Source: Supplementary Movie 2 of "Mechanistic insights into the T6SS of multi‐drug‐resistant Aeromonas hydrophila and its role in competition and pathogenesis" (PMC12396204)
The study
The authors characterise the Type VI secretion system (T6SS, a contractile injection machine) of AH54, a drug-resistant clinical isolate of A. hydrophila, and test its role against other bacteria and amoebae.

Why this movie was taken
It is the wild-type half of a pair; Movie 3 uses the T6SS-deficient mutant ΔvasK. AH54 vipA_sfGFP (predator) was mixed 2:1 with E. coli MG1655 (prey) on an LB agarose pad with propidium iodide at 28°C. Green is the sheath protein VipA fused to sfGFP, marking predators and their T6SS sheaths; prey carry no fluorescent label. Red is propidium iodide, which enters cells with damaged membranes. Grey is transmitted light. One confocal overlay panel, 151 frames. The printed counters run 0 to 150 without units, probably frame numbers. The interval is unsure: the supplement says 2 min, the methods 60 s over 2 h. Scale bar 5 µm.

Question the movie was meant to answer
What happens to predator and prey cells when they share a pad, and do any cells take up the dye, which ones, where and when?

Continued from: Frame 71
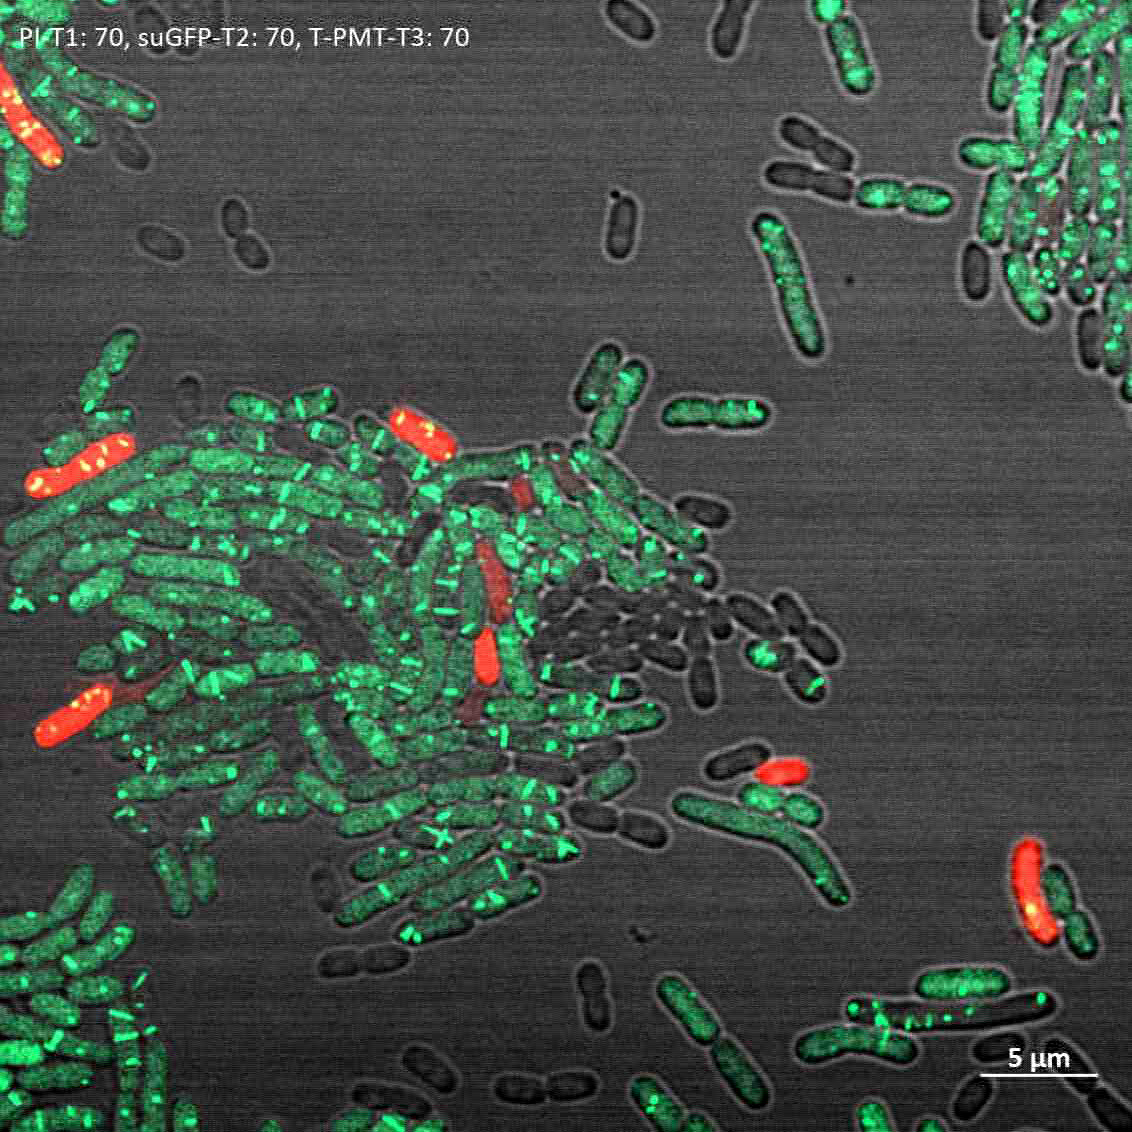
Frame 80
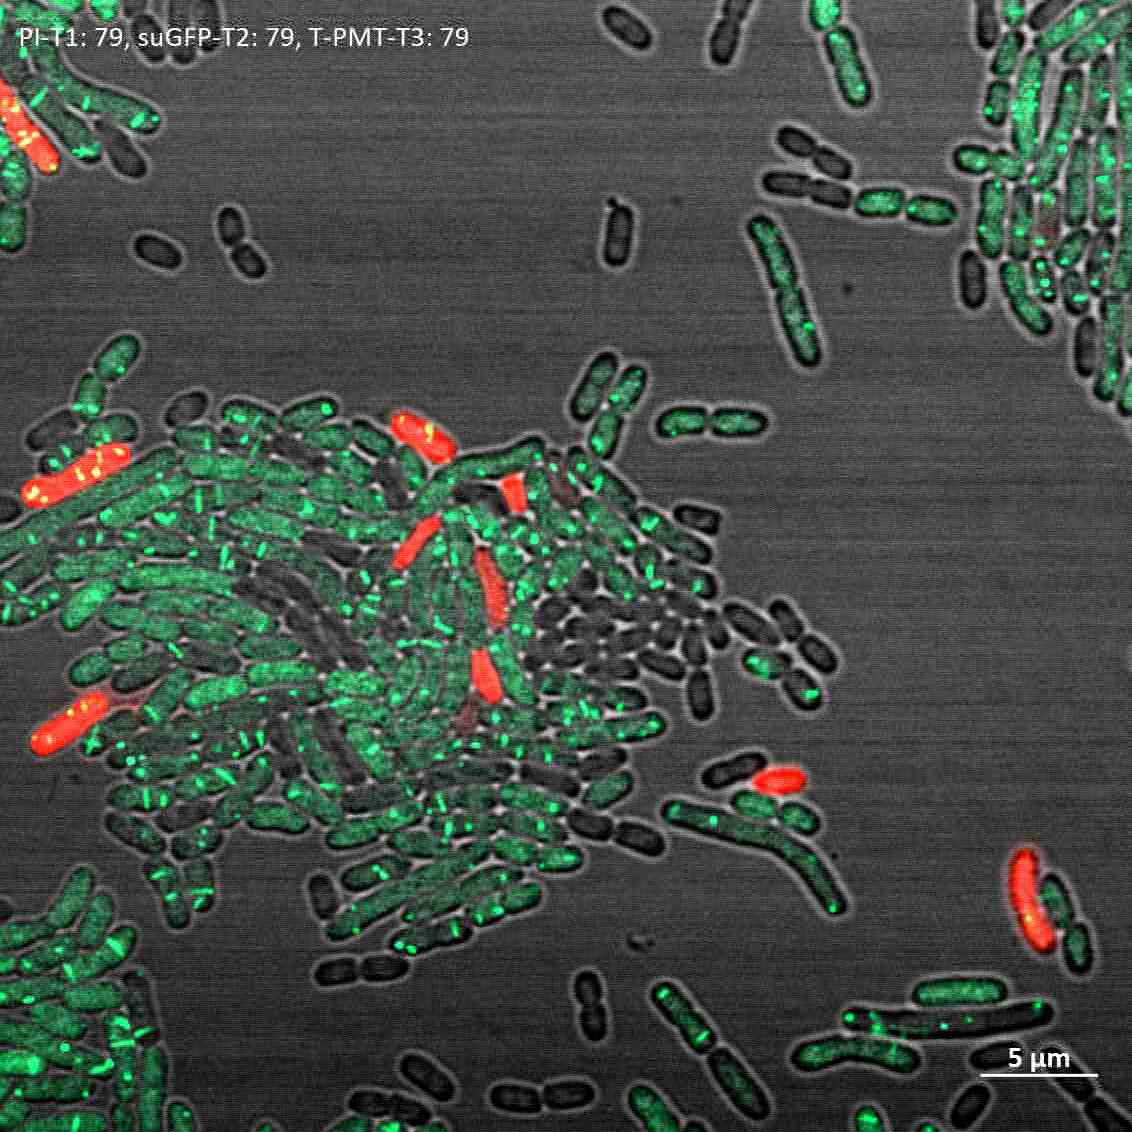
Prey-like cells continue to fail one at a time at contacts with armed *A. hydrophila*. In the upper middle of the central cluster, a narrow dark cell without evident VipA excluded propidium until 76, then stained brightly along its whole length by 78. Such sudden filling points to abrupt envelope rupture, probably after T6SS hits, though no shot is resolved.

The small body near the cluster's top took a slower course, brightening stepwise from weak to intense stain, and the upper cell of the mid-cluster column also deepened. Its partial leak was therefore progressive. Differences in hit number, effector or repair could explain the two tempos.

Beside that small body, a horizontal dark cell lying between predators has narrowed and bent while still excluding the dye. It resembles the cell outside the cluster that shrank before it failed, so it is probably damaged already.

Dark cells in the left-hand pocket and the packed right-hand group still exclude the dye, as does the survivor touching the killed cell outside the cluster. Inner members of the group may be shielded by kin, but edge cells survive too. Isolated dark cells stay intact, and the lone predator's midcell constriction has deepened into near-separate daughters.

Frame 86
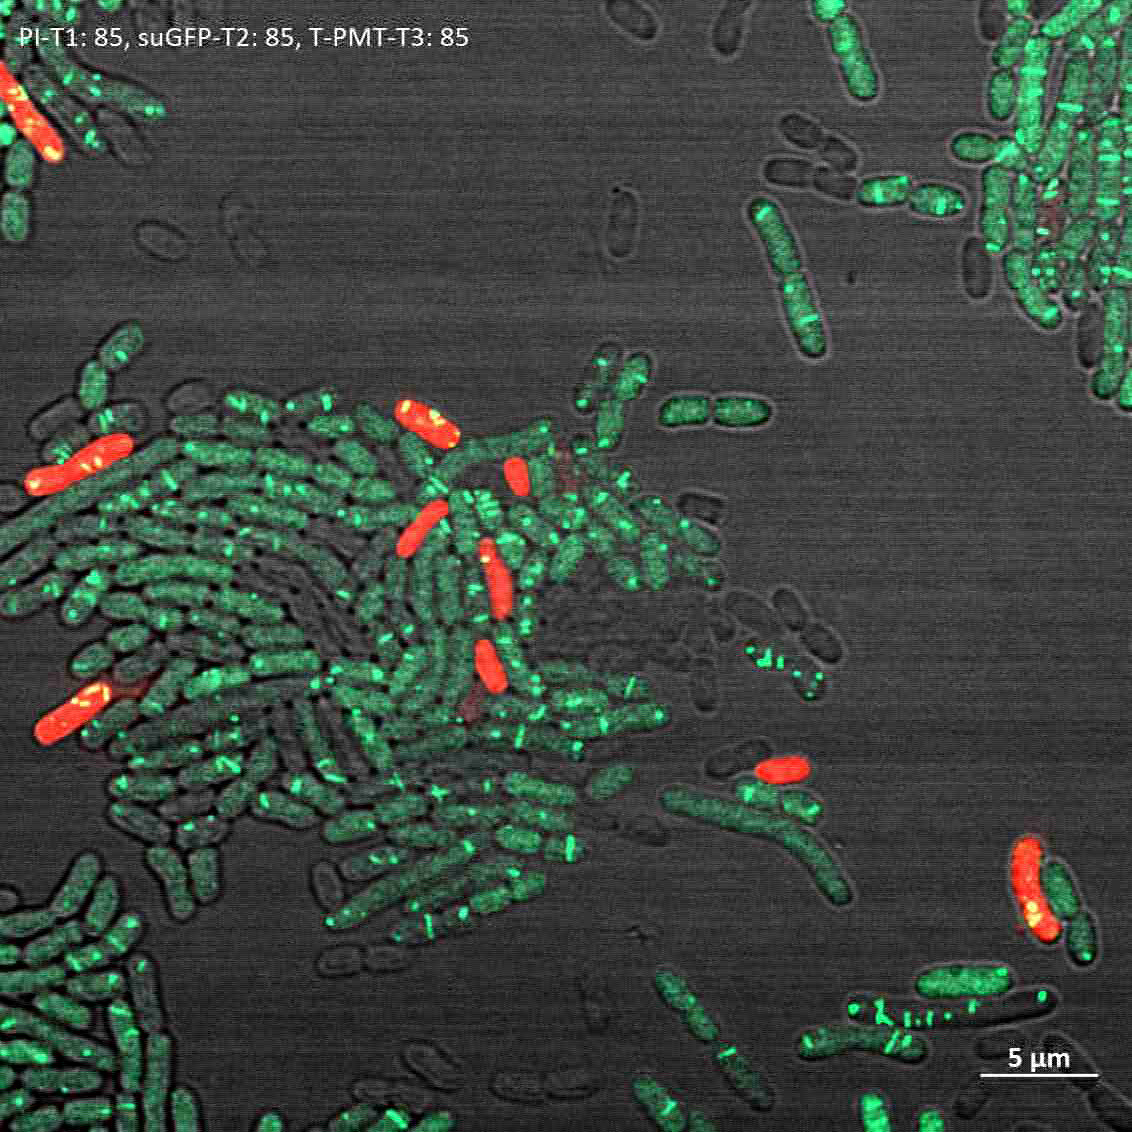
Killing pauses over this interval while sheath cycling continues: no further cell clearly becomes permeable. The recently failed prey-like cells stay bright, and the faintly stained bodies near the cluster's top right, below the mid-cluster column and in the right-hand predator cluster have not filled. Envelope failure therefore comes in scattered events rather than as a spreading wave.

At the cluster's lower left margin, two *A. hydrophila* carried ladders of crosswise VipA bars for several time points, then lost them and became mostly diffuse, fitting contraction and recycling. In contrast, a predator beside the right-hand prey group and the long one near the dividing lone cell now hold rows of foci over little diffuse VipA, probably because assembly has drawn down their soluble pools.

The fading of prey in that group is defocus, since isolated dark cells fade too; it is not lysis.

A caution: the upper stained cell of the mid-cluster column now shows a VipA-like spot at one pole, so it may be a dead predator, or a neighbour's sheath may overlap it.

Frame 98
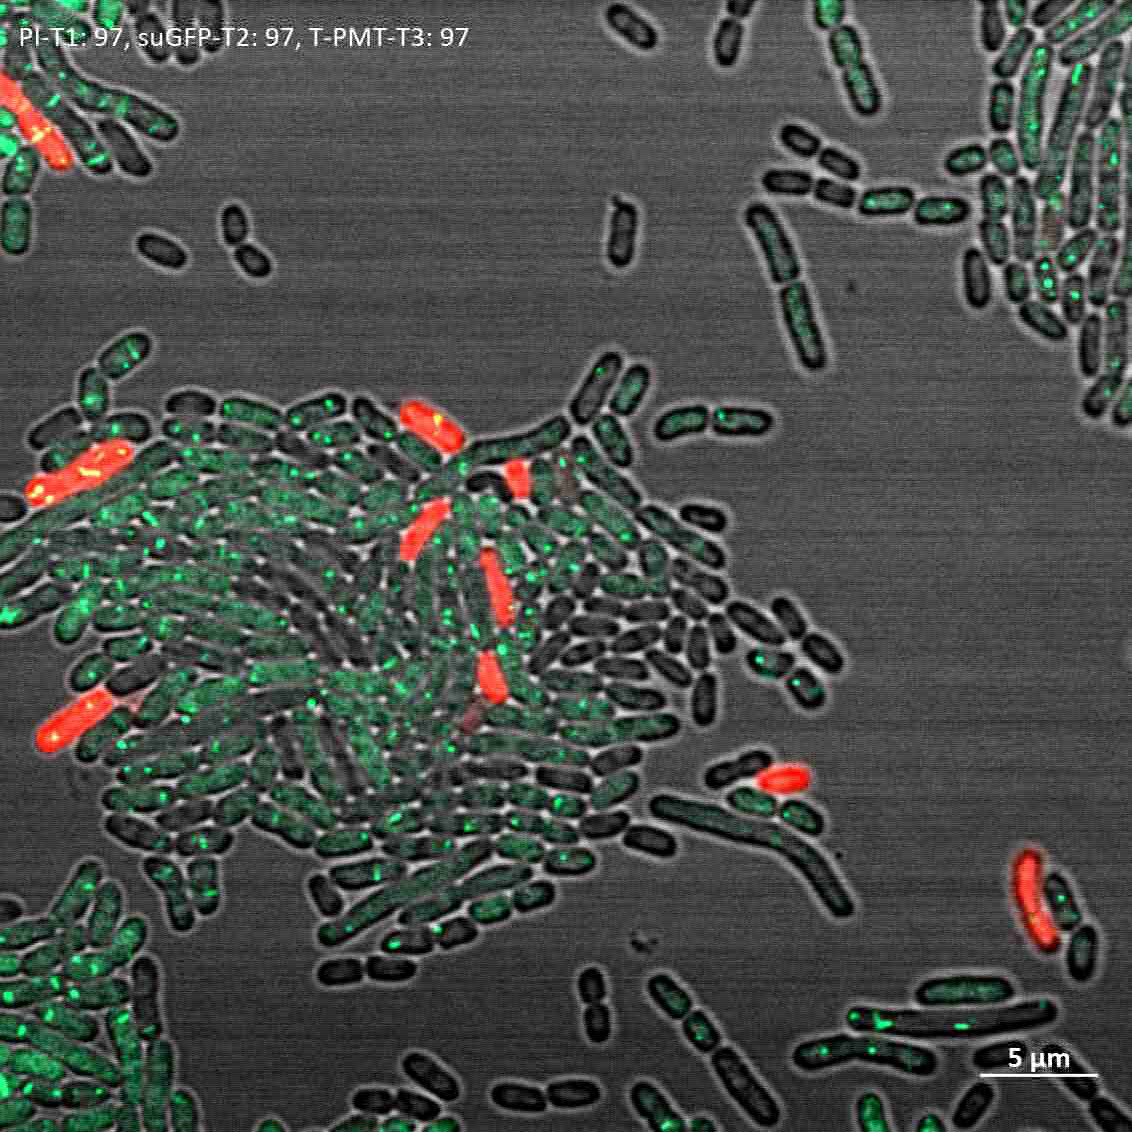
The pause in killing continues: no further cell clearly becomes permeable, and much of the prey-like population beside armed predators is still alive by the propidium test. The group on the central cluster's right now resolves into many separate, smooth-edged, dye-free cells, including edge cells lying against *A. hydrophila*, confirming that its earlier fading was defocus. Shielding by kin could protect the inner members, but survivors at the edge suggest that hits are infrequent or often sublethal. The dark cell touching the killed one outside the cluster also excludes dye and now looks pinched at midcell, so it is probably still dividing.

Live predators kept rearranging VipA bars and foci, but the sudden widespread dimming at the end is not mass firing, because the fixed bodies in dead predators fade with it as focus shifts. The polar spot on the mid-cluster stained cell is lost too, so that cell's identity stays open. The faintly stained bodies remain unfilled.

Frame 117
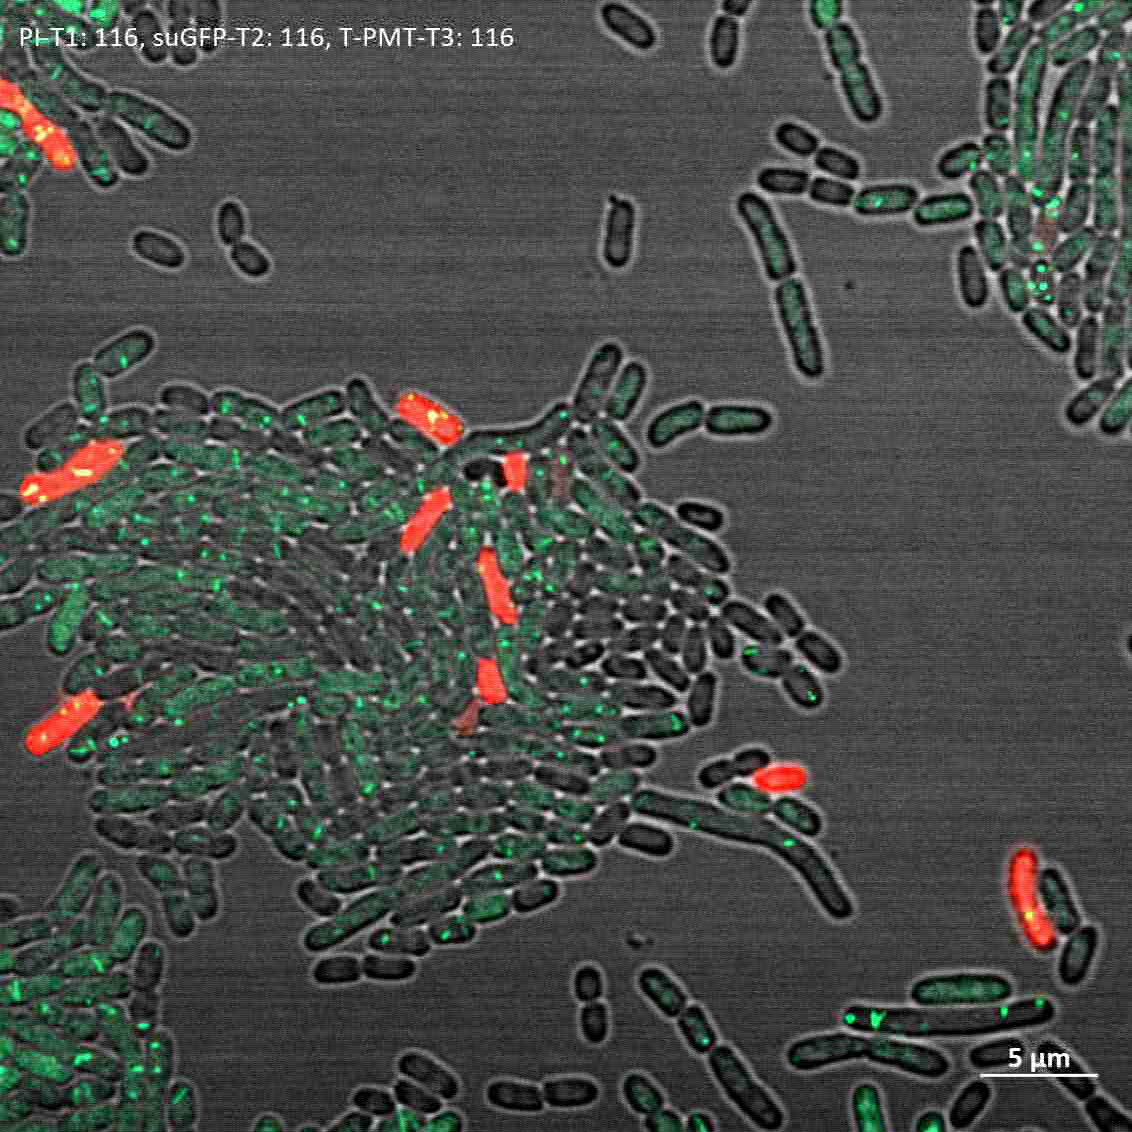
No new cell fills abruptly, but one faint victim is leaking further. The wedge-shaped body below the mid-cluster column has grown about 1.6-fold brighter at similar focus, though it remains far dimmer than the dead cells. It began as a short dark rod at the foot of that column, so it is more likely a slowly failing prey-like cell, squeezed into a wedge by its neighbours, than loose nucleic acid.

Near the cluster's top, the bent dark cell between predators is now compact and very dark, with a clear gap around it, yet still excludes propidium. Its cytoplasm has probably pulled in while its membrane holds.

Predators keep cycling sheaths: at the cluster's left edge, one *A. hydrophila* carried bright VipA bars for several time points, then lost them and is now almost evenly diffuse, fitting disassembly into soluble subunits.

The right-hand prey-like group still excludes propidium against armed predators. So does the survivor touching the killed cell outside the cluster, whose midcell constriction has deepened. Isolated dark cells have barely lengthened, so growth is probably slow here. Sheath turnover therefore does not predict kills; most assemblies probably miss, hit kin or deliver sublethal doses.

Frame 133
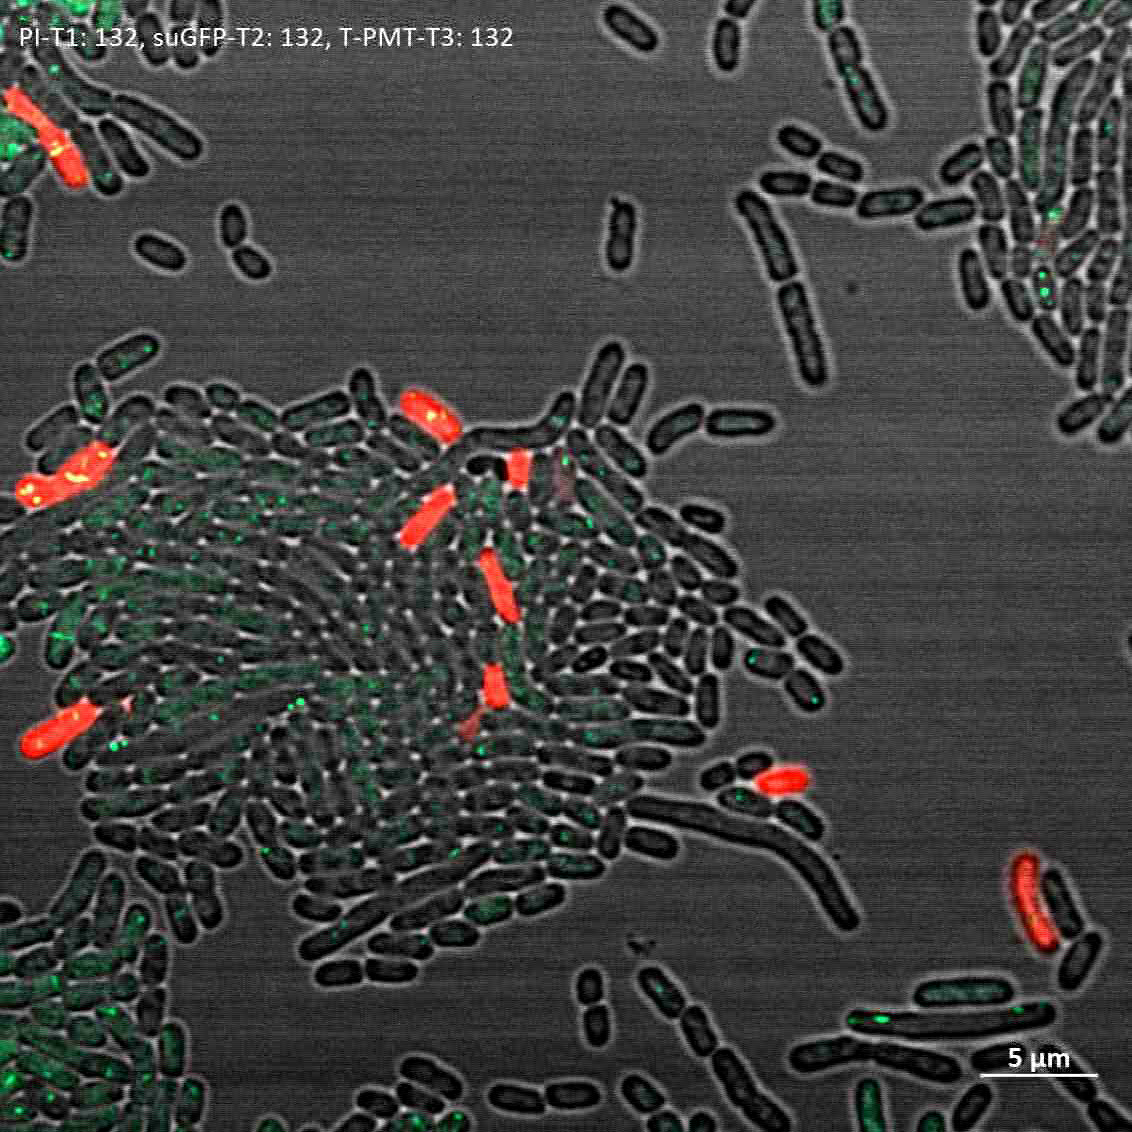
Killing stays paused: every brightly permeable cell was already permeable, and no new cell fills with propidium. The survivor touching the killed cell outside the cluster has separated into two daughters beside a predator, clear evidence that contact is not always lethal. The compact dark cell near the cluster's top still excludes dye.

Live predators go on rebuilding sheaths. The *A. hydrophila* at the cluster's left edge that had become evenly diffuse formed new bars, lost most of them, and now carries one across its width again, fitting ClpV recycling. Beside the dead cell at the lower left, a few round foci persist in place, so they may be contracted sheaths awaiting recycling or aggregates.

Diffuse VipA has fallen in lone and crowded predators alike, and not only through focus: compared with an equally sharp frame at 97, signal in the clusters is down by half or more, while fixed VipA in the curved dead cell is unchanged. Reduced synthesis, dilution by growth or bleaching are possible causes; discharge would not remove the protein. Darkness alone now identifies prey poorly.

The VipA-like spot in the upper mid-cluster stained cell kept its place through most of the interval, so that cell may be a dead predator. The faint bodies still do not fill.

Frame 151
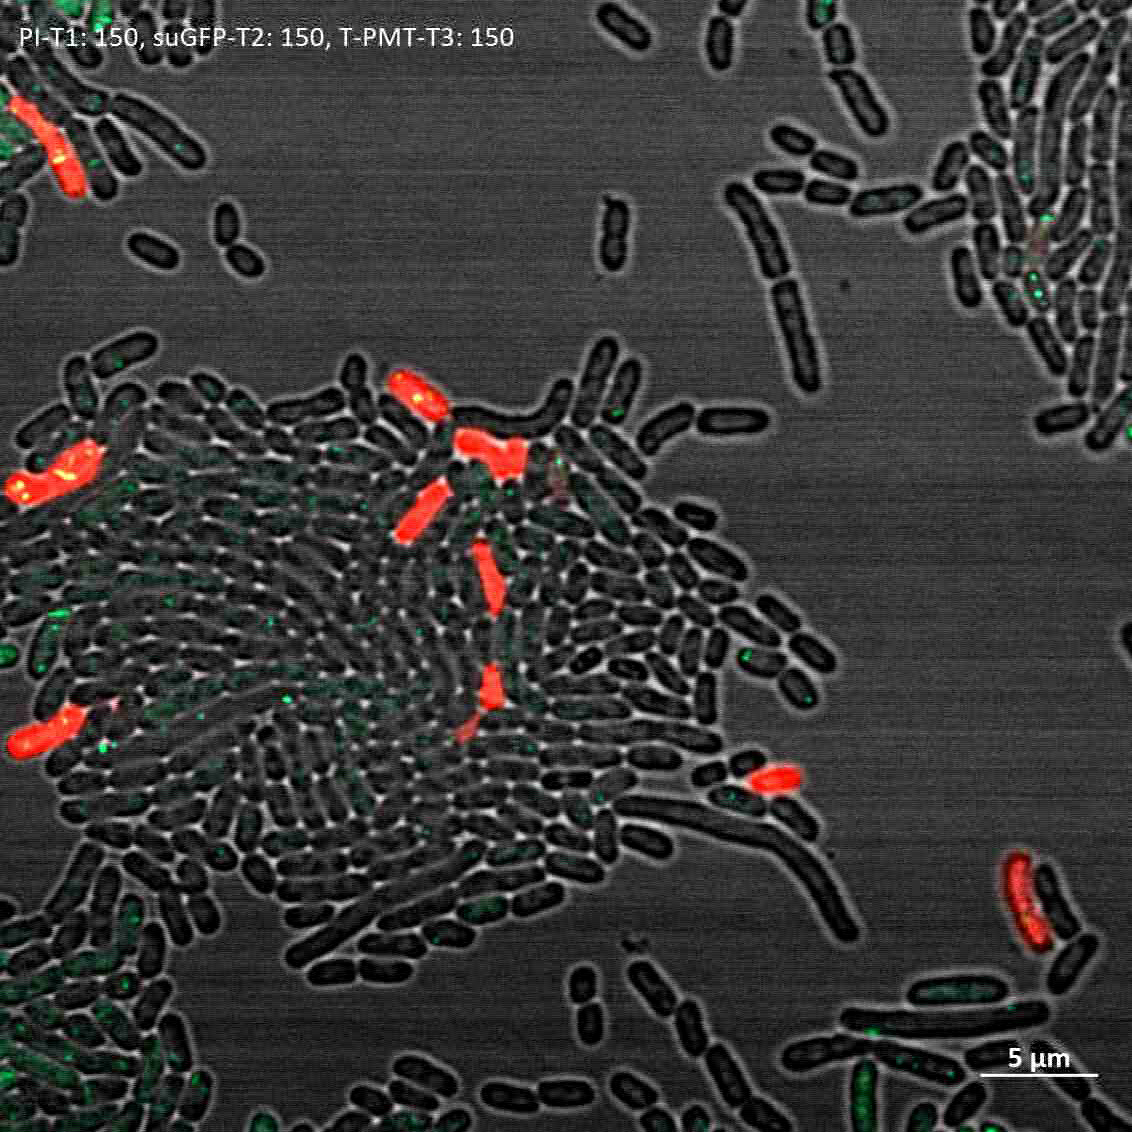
The long pause in killing ends when one more prey-like cell fails near the top of the central cluster. This is the dark cell that had bent by 79 and stood compact and black, with a gap around it, from about 97. It excluded propidium until 132, was tinted at 133 and bright along its whole length at 134, swelling to fill the gap. It showed no VipA even earlier, when its neighbours were bright. Shrinkage long before a sudden rupture repeats the course of the cell killed outside the cluster, and fits slow damage after T6SS hits from adjoining *A. hydrophila*, though no shot is resolved. It lies against an earlier victim, so that contact zone may be especially exposed.

At the left edge, the cycling predator lost its crosswise VipA bar, showed smaller foci, then built a bar nearer one pole, so sheaths still assemble although VipA is now faint almost everywhere. The round foci beside the lower-left dead cell persist.

The right-hand group, the survivor's two daughters and isolated dark cells still exclude dye, although faded VipA makes late dark cells hard to assign. Killing here is thus contact-associated but sparse; attributing it to the T6SS needs the ΔvasK comparison.

